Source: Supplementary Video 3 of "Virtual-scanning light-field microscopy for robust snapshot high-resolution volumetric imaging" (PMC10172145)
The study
Light-field microscopy records a whole volume in one camera snapshot, and software reconstructs the 3D image. The authors develop a neural-network-based version, VsLFM, and test it on several living samples against ordinary light-field reconstruction (LFM) and two earlier networks, VCD-Net and HyLFM-Net.

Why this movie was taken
It is a test on a fast-moving sample unlike the training data. A living Tg(flk:EGFP; gata1:DsRed) zebrafish larva, 3–4 days postfertilization, anaesthetised and embedded in agarose, is imaged with a ×20/0.5 NA air objective at 50 two-colour volumes per second. Vessels are cyan; circulating blood cells are magenta. All three networks were trained on mouse liver data (vessels and neutrophils, ×63 objective). Four labelled 3D renderings: LFM, VCD-Net, HyLFM-Net, VsLFM. At the start, one box each, scale bar 60 µm; at the end, a closer view with two boxes each (both colours; cyan only), scale bar 20 µm, labelled play speed ×0.267. Printed clock: 0.00 s at first frame, 1.99 s at last.

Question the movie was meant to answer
How do vessels and moving blood cells appear in each of the four reconstructions, and do these differ?

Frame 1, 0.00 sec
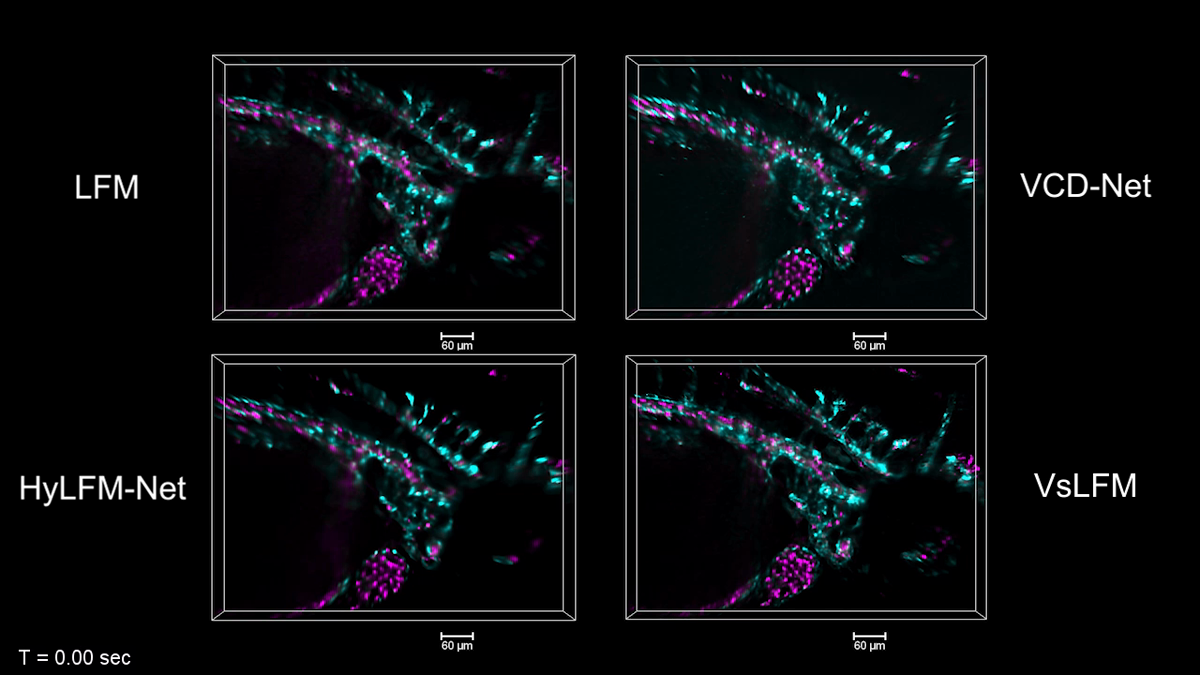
The larva's circulation is a closed loop: the heart pumps red blood cells into arteries through the pharyngeal arches to head and trunk, and veins return them over the yolk. The flk promoter drives EGFP in endothelium, including the endocardium, so it outlines the walls; gata1 drives DsRed in erythroid cells, so it marks the cargo. Unanaesthetised zebrafish hearts beat a little over three times a second at 28 °C (PMC7005164), so 50 volumes per second should give roughly 15 samples per beat. The test is whether each reconstruction keeps thin walls and fast cells distinct, although the networks learned from mouse liver.

Here a rounded, thinly EGFP-lined compartment beside the dark, presumably yolk-filled region is packed with separate DsRed cells. It is probably a heart chamber; its fullness suits filling, but one frame cannot fix the phase. A stream of cells along the yolk margin, probably venous return, runs up beside it behind its own thin wall, so whether it feeds this chamber directly is unclear. Cells also occupy the broad trunk vessel, while fine, comb-like branches, probably hindbrain vessels, rise toward the dorsal side.

All four renderings recover this layout. VsLFM shows the fine branches and chamber lining most crisply; LFM and HyLFM-Net look softer, and VCD-Net adds haze over the yolk that should not be read as vessel signal.

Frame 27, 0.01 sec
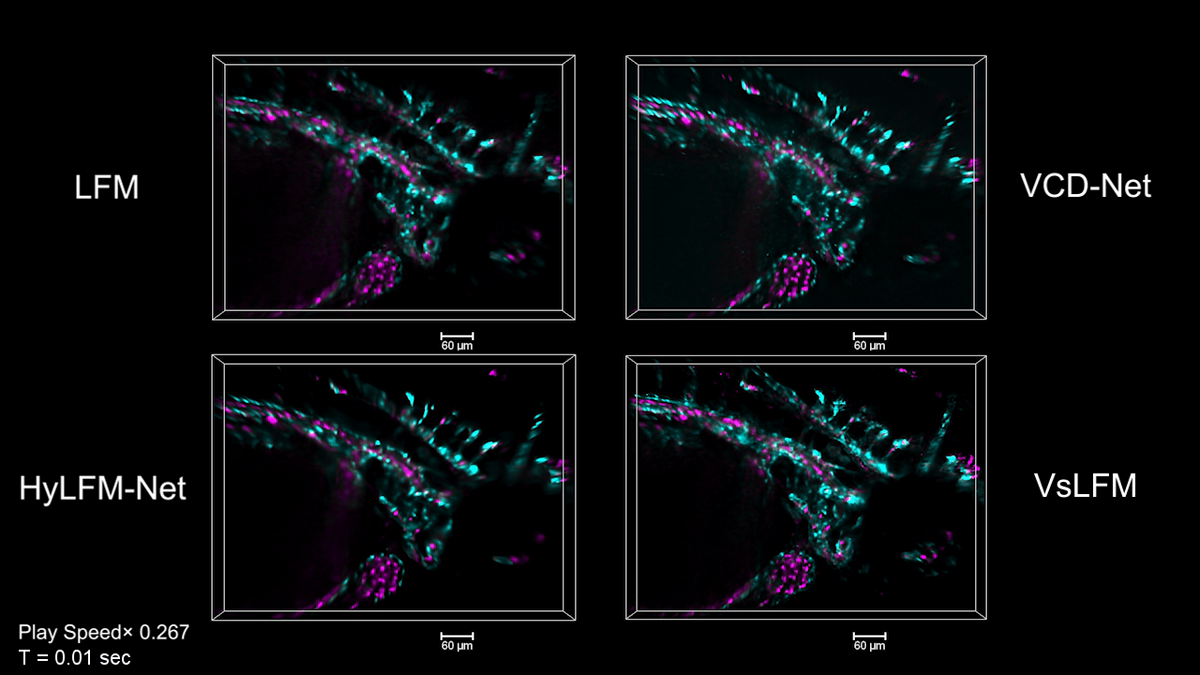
The heart chamber has probably begun to empty. It holds fewer DsRed erythroid cells, and its profile is smaller in all four reconstructions, by roughly a tenth to a quarter, with more clear space between the cells and the lining. This would fit early contraction, when muscle outside the endocardium squeezes the lumen. The view does not show where the cells went, so cells moving out of view or a different part of the beat remain possible.

The rest of the circuit is moving too: erythrocytes in the broad trunk vessel have been replaced by a new arrangement, and the bright cluster in the lowest arch loop has dimmed by about half. These cells cannot be matched one to one, and although the clock reads 0.01 s this is the next volume, nominally 20 ms later, so speed and direction are not measurable from a single step.

The comb-like branches stay in place, as expected of vessel walls. VsLFM keeps the chamber lining and its cells most distinct, while LFM and HyLFM-Net merge some trunk cells into streaks or clumps.

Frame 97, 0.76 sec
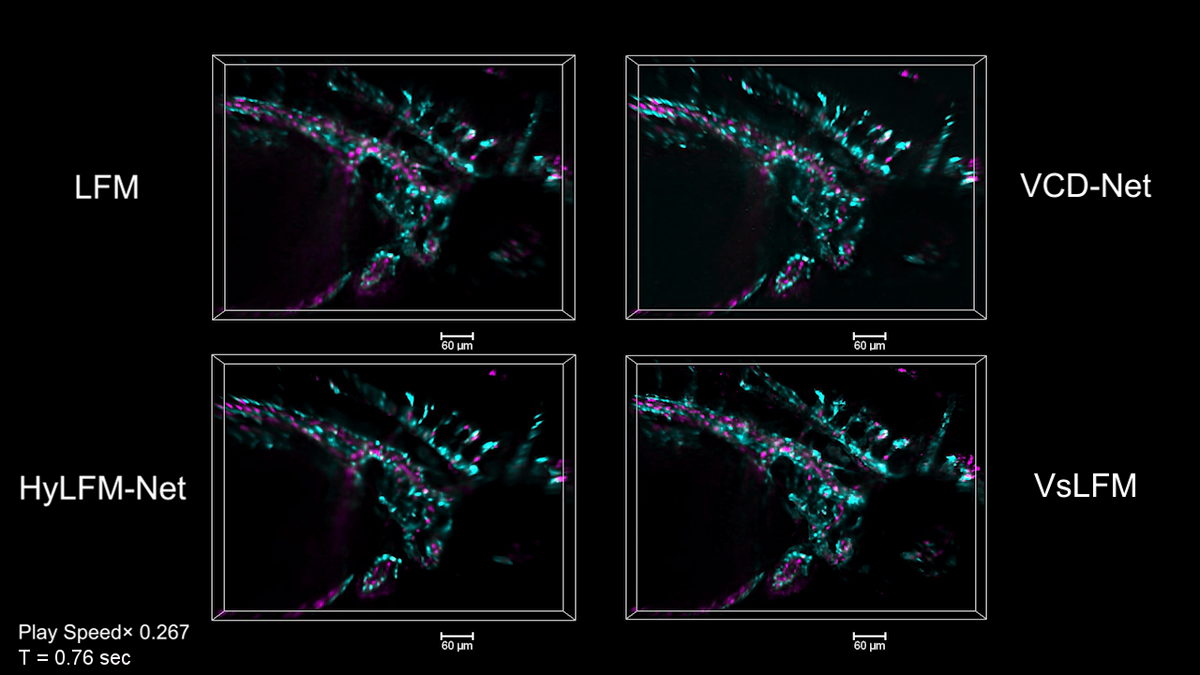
The heart is beating steadily, and the compartment is now clearly a contractile chamber, which supports the earlier reading of emptying. It is caught near its smallest: only a dozen or so DsRed erythroid cells remain, and its EGFP-positive endocardial cells are crowded into a brighter, thicker-looking rim, as expected when the muscle outside squeezes the lining inward.

The chamber distends within about two to three volumes (40–60 ms), loses most of its cells over roughly 0.1 s, and its lining draws in a little longer. In zebrafish at 3 days, ventricular inflow is brief and fast while ejection is slower and steadier (PMC8284633), so this timing suits a ventricle loaded by atrial contraction, but the chamber's identity is not settled. Faint DsRed haze along the ventral side of the emptied chamber, away from the arches, may be the neighbouring chamber filling at another depth. By the printed clock one beat takes about 0.2 s, so there are nearer 10 volumes per beat than the 15 I estimated.

Arch and trunk vessels keep their layout while erythrocytes pass through. VsLFM still resolves several cells in the small vessel ahead of the arches, where HyLFM-Net leaves little more than a streak.

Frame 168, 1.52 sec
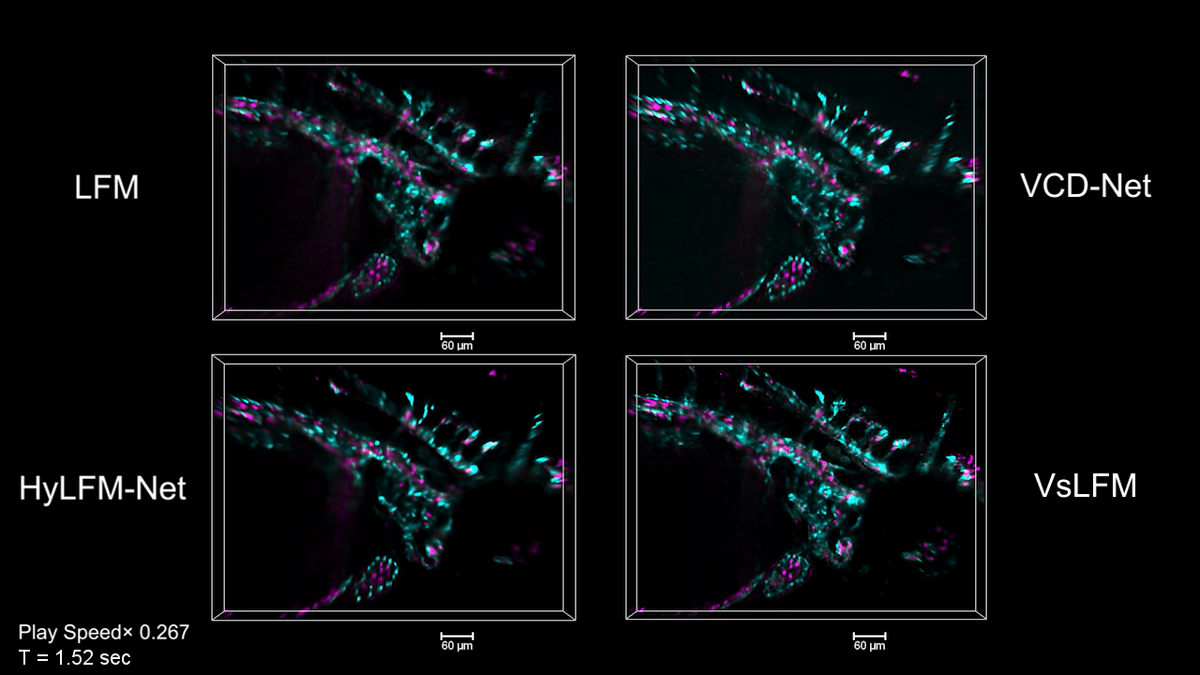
The heart keeps a regular beat of about 0.2 s through several cycles, with no sign of slowing. The chamber is now late in emptying: most of its DsRed erythrocytes have left, and its EGFP-positive endocardium is still drawing in around the ten or so that remain, so it is less tightly squeezed than before. After filling abruptly, the chamber stays distended for roughly 50 ms before it empties. The DsRed haze along its ventral side is clearest when it is smallest and fades as it fills, which fits a neighbouring chamber pushing blood in, probably atrium into ventricle, though a shift in depth could look the same.

The arch and comb-like vessels hold their layout. Trunk erythrocytes are more clumped, but spacing varies from beat to beat, so this need not mean altered flow.

A diffuse, nearly steady DsRed band at the yolk's front edge, possibly blood at another depth or scattered light, shows in LFM, VCD-Net and HyLFM-Net but is nearly absent in VsLFM, so its darker background may also lose real signal.

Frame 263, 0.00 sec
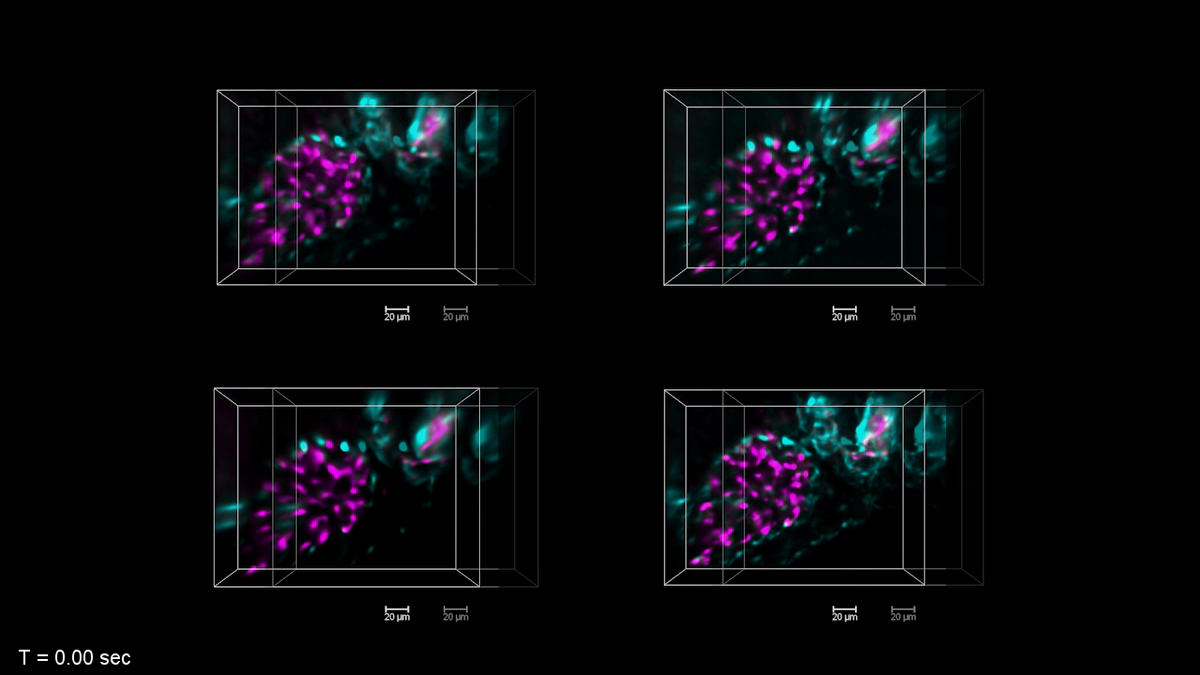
The heart completes two more beats of about 0.2 s before the recording ends at about 2.00 s. The movie then returns to its first moment (printed clock 0.00) and enlarges the chamber, so this is the full, early state again rather than a new beat. Dozens of DsRed erythrocytes fill a lumen roughly 80–100 µm across and 120–130 µm long, with beads of EGFP-positive endocardium along the side facing the arches.

The chamber narrows away from the arches, toward the yolk side, and a file of erythrocytes occupies that tip, which may mark its inlet. In the beats just before, the erythrocyte stream along the yolk margin stayed behind its own EGFP-lined wall, and a dark gap opened between it and the contracted chamber. Direct continuity is therefore doubtful, and the stream is more likely venous return running to a neighbouring chamber. It also thins as this chamber empties, so venous flow probably pulses with the beat. Erythrocytes also lie within the EGFP-lined arch loop nearby.

VsLFM separates the most cells and keeps the arch walls finely drawn; LFM blurs them, while HyLFM-Net keeps bright rim beads but loses much of the thin wall. The fainter EGFP beyond the chamber comes from an emerging EGFP-only copy, not a second wall or vessel.

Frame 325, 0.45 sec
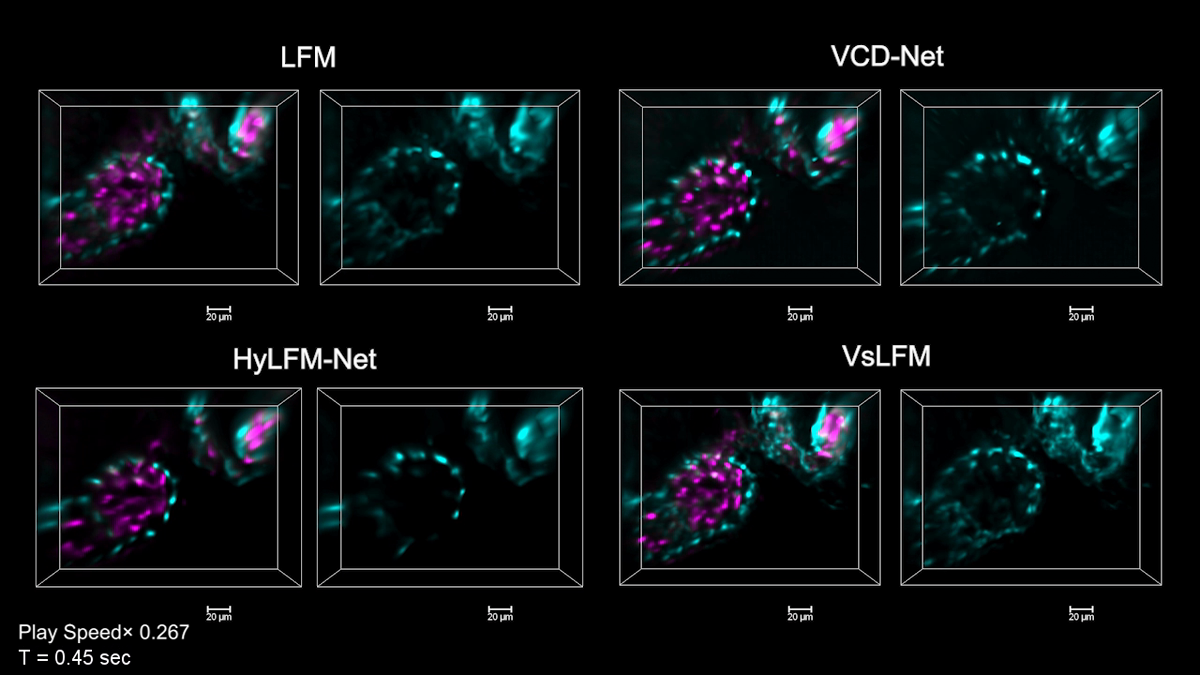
The heart keeps its 0.2-second beat, and this chamber now looks more like the ventricle. At 0.45 s it is in early contraction: DsRed erythrocytes still crowd a lumen narrower than at its fullest, around 0.40 s. As it contracts, a faint DsRed trail runs from its dorsal end to the arches, and over the same few volumes DsRed in the nearby arch loop about doubles, as expected if it ejects through the outflow tract. Just before it refilled, a DsRed haze wrapped its ventral side, away from the arches, then vanished as the lumen filled over about two volumes (40 ms), fitting atrial loading. An atrium would be expected to fill more slowly from the veins and would not eject straight toward the arches, so ventricle is the better reading, though overlap in depth remains possible.

The EGFP-only views show the endocardium as a beaded ring, probably cell bodies joined by thinner sheets. VsLFM retains the beads plus faint wall across the chamber face; LFM blurs that wall, VCD-Net breaks it into spots over haze, and HyLFM-Net keeps mainly the arch-facing beads.

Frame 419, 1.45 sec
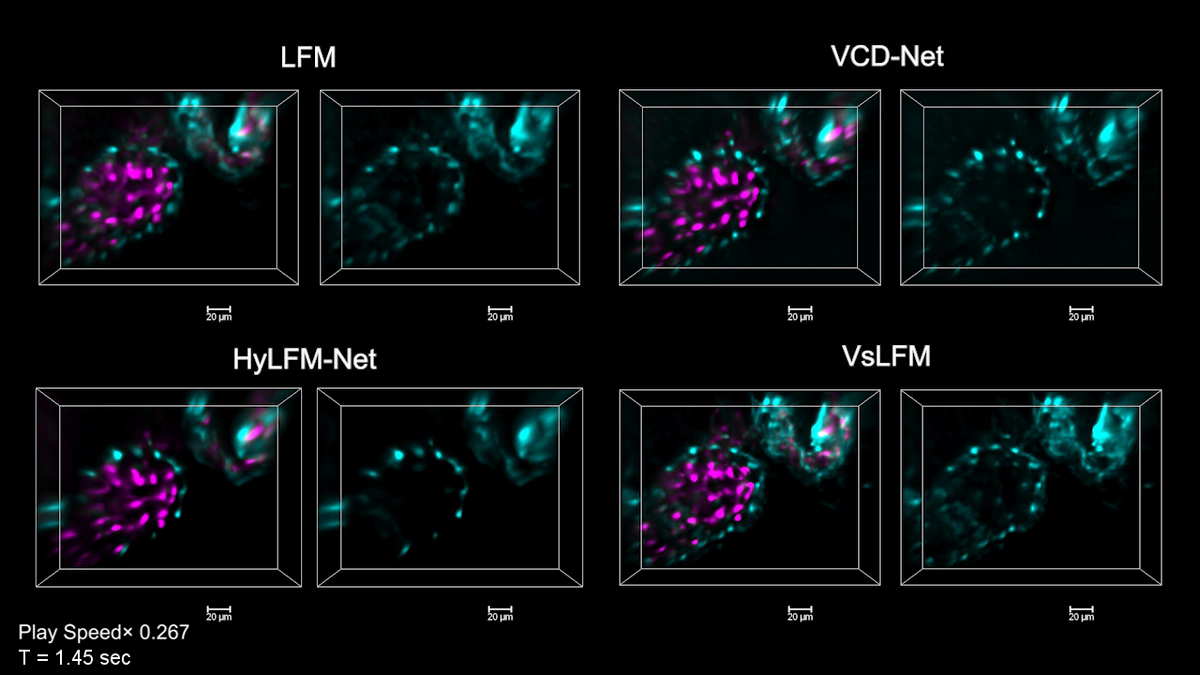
The heart has completed five more beats in one second and has again just started to contract from its fullest state, so its 0.2-second rhythm is holding. That is about 290 beats per minute, fast for an anaesthetised larva, so the absolute rate rests on the printed clock.

DsRed haze along the chamber's ventral side builds through contraction, then disappears within one or two volumes as erythrocytes fill the lumen. This fits an atrium refilling while the ventricle ejects, then emptying into it. The faint DsRed trail toward the arches returns as contraction starts, supporting ventricular outflow. The arch loop holds fewer erythrocytes than at 0.45 s, but this volume is caught slightly earlier in the beat. Across these five beats its DsRed rises by about a third shortly after each contraction begins, so the loop does receive a pulse with each beat, though the size varies with cell spacing.

EGFP-positive endocardial beads crowd together in the emptied chamber and spread apart and dim when stretched. VsLFM keeps this thin, distended wall most continuous; HyLFM-Net retains only scattered rim beads, and VCD-Net mostly separate spots.

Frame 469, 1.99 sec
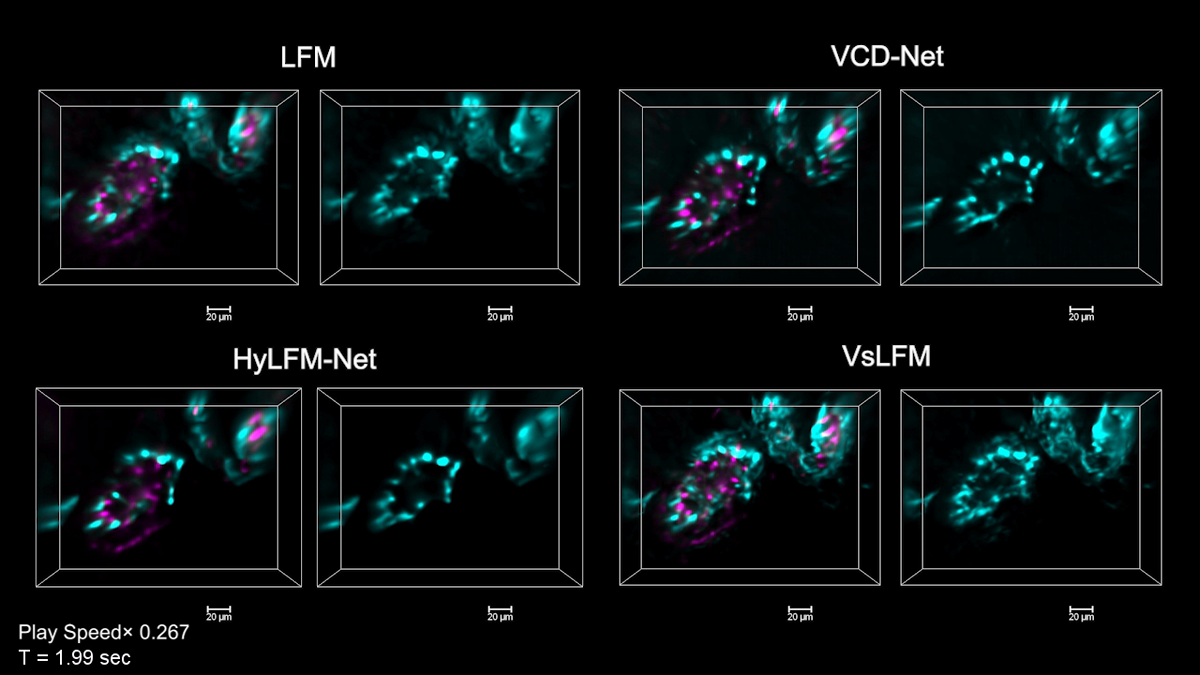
The heart completes two more 0.2-second beats and most of a third, ending as the probable ventricle starts to refill. The chamber is fullest around 1.84 s, loses most of its DsRed erythrocytes by about 1.91 s, and is smallest near 1.97 s. Now erythrocytes reappear inside while the EGFP-positive endocardial cells are still crowded together, so blood is probably entering just before the wall stretches. The DsRed band along the ventral side built up during emptying and has not yet gone, which fits an atrium beginning to pump its load across, although the valve is not visible.

A DsRed trail from the chamber to the arches appears around 1.86–1.89 s, and erythrocytes spread through the arch loop around 1.88–1.91 s, again in the order expected of ejection.

VsLFM shows the contracted endocardium as a fine beaded meshwork; LFM blurs it, and VCD-Net and HyLFM-Net show mainly coarse rim spots. VsLFM also retains the ventral band as fine streaks, so it does not discard all dim signal. That band is a different, pulsing structure from the steady one at the yolk's front edge, so the concern about the latter stands.

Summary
The larval heart pumps gata1:DsRed erythrocytes through flk:EGFP-lined vessels, from arches to trunk and back along the yolk. One chamber fills and empties about every 0.2 s by the printed clock, roughly 10 volumes per beat, with no visible slowing through 1.99 s. It is packed with erythrocytes at 0.00 s and nearly empty at 0.76 s. In the enlarged replay it is full at about 0.40 s and already contracting at 0.45 s, is fullest again near 1.84 s, smallest near 1.97 s, and starts to refill at 1.99 s. Filling takes about 40–60 ms and emptying about 0.1 s; its profile shrinks by about half.

The chamber is probably the ventricle. DsRed haze along its ventral side builds as it empties and goes as it fills, fitting an atrium that loads it. As it starts to contract, a faint trail runs to the arches, and the arch loop then brightens, the order expected of ejection. Brief filling and slower ejection also match the ventricle at 3 days (PMC8284633). No valve is visible, so overlap in depth remains possible. The stream along the yolk margin, probably venous return, stays separate from this chamber. Endocardial cells crowd together in contraction and spread during filling. Arch and trunk walls keep their layout while erythrocytes pass through; an arch wall in VsLFM stays almost fixed.

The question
The movie answers this partly. All four reconstructions capture the same vessels, moving erythrocytes and beat, but detail differs. VsLFM best separates crowded erythrocytes, about 33 distinct spots in the full chamber against 25–27 in the others, and draws fine walls (0.00 and 0.76 s); at 0.45 s it keeps faint endocardium across the chamber face, and at 1.99 s a contracted meshwork. LFM keeps the wall but blurs it. VCD-Net is sharp but breaks the wall into spots and adds haze over the yolk. HyLFM-Net keeps bright rim beads but loses thin wall. VsLFM therefore looks best on this unfamiliar sample, but without an independent reference, sharper detail is not proven accurate. Its dark background may hide dim signal: the steady band at the yolk's front edge is less than a third as bright as in the other three.

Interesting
First, about 290 beats per minute is fast. Larval rates are often given as 120–180 (PMC8284633), and unanaesthetised embryos reached about 210 by 72 hours at 28 °C; younger embryos reached about 325 at 35 °C (PMC7005164). Warming is therefore a plausible cause, as are stress or a clock that misstates real time. I am confident in the rhythm relative to the clock, not in the absolute rate. High-speed brightfield of the same larva at controlled temperature would test it.

Second, endocardial beads are brightest facing the arches, and crowd and spread with each beat. They may be cell bodies joined by thin, stretchable sheets, with thicker cells near the outflow. The crowding is clear; the cell shapes are a guess. Nuclear and membrane endothelial markers, imaged by light-sheet, would show them.

Third, the nearby arch wall moves by well under a micrometre although the chamber empties beside it, yet erythrocytes in the arches still pulse with each beat. The flow pulse therefore reaches the arches. The wall may be stiff or well supported, an elastic outflow tract may soften the pressure, or wall motion may be below resolution. Diameter and erythrocyte velocity measured along the outflow tract and arches would distinguish these.

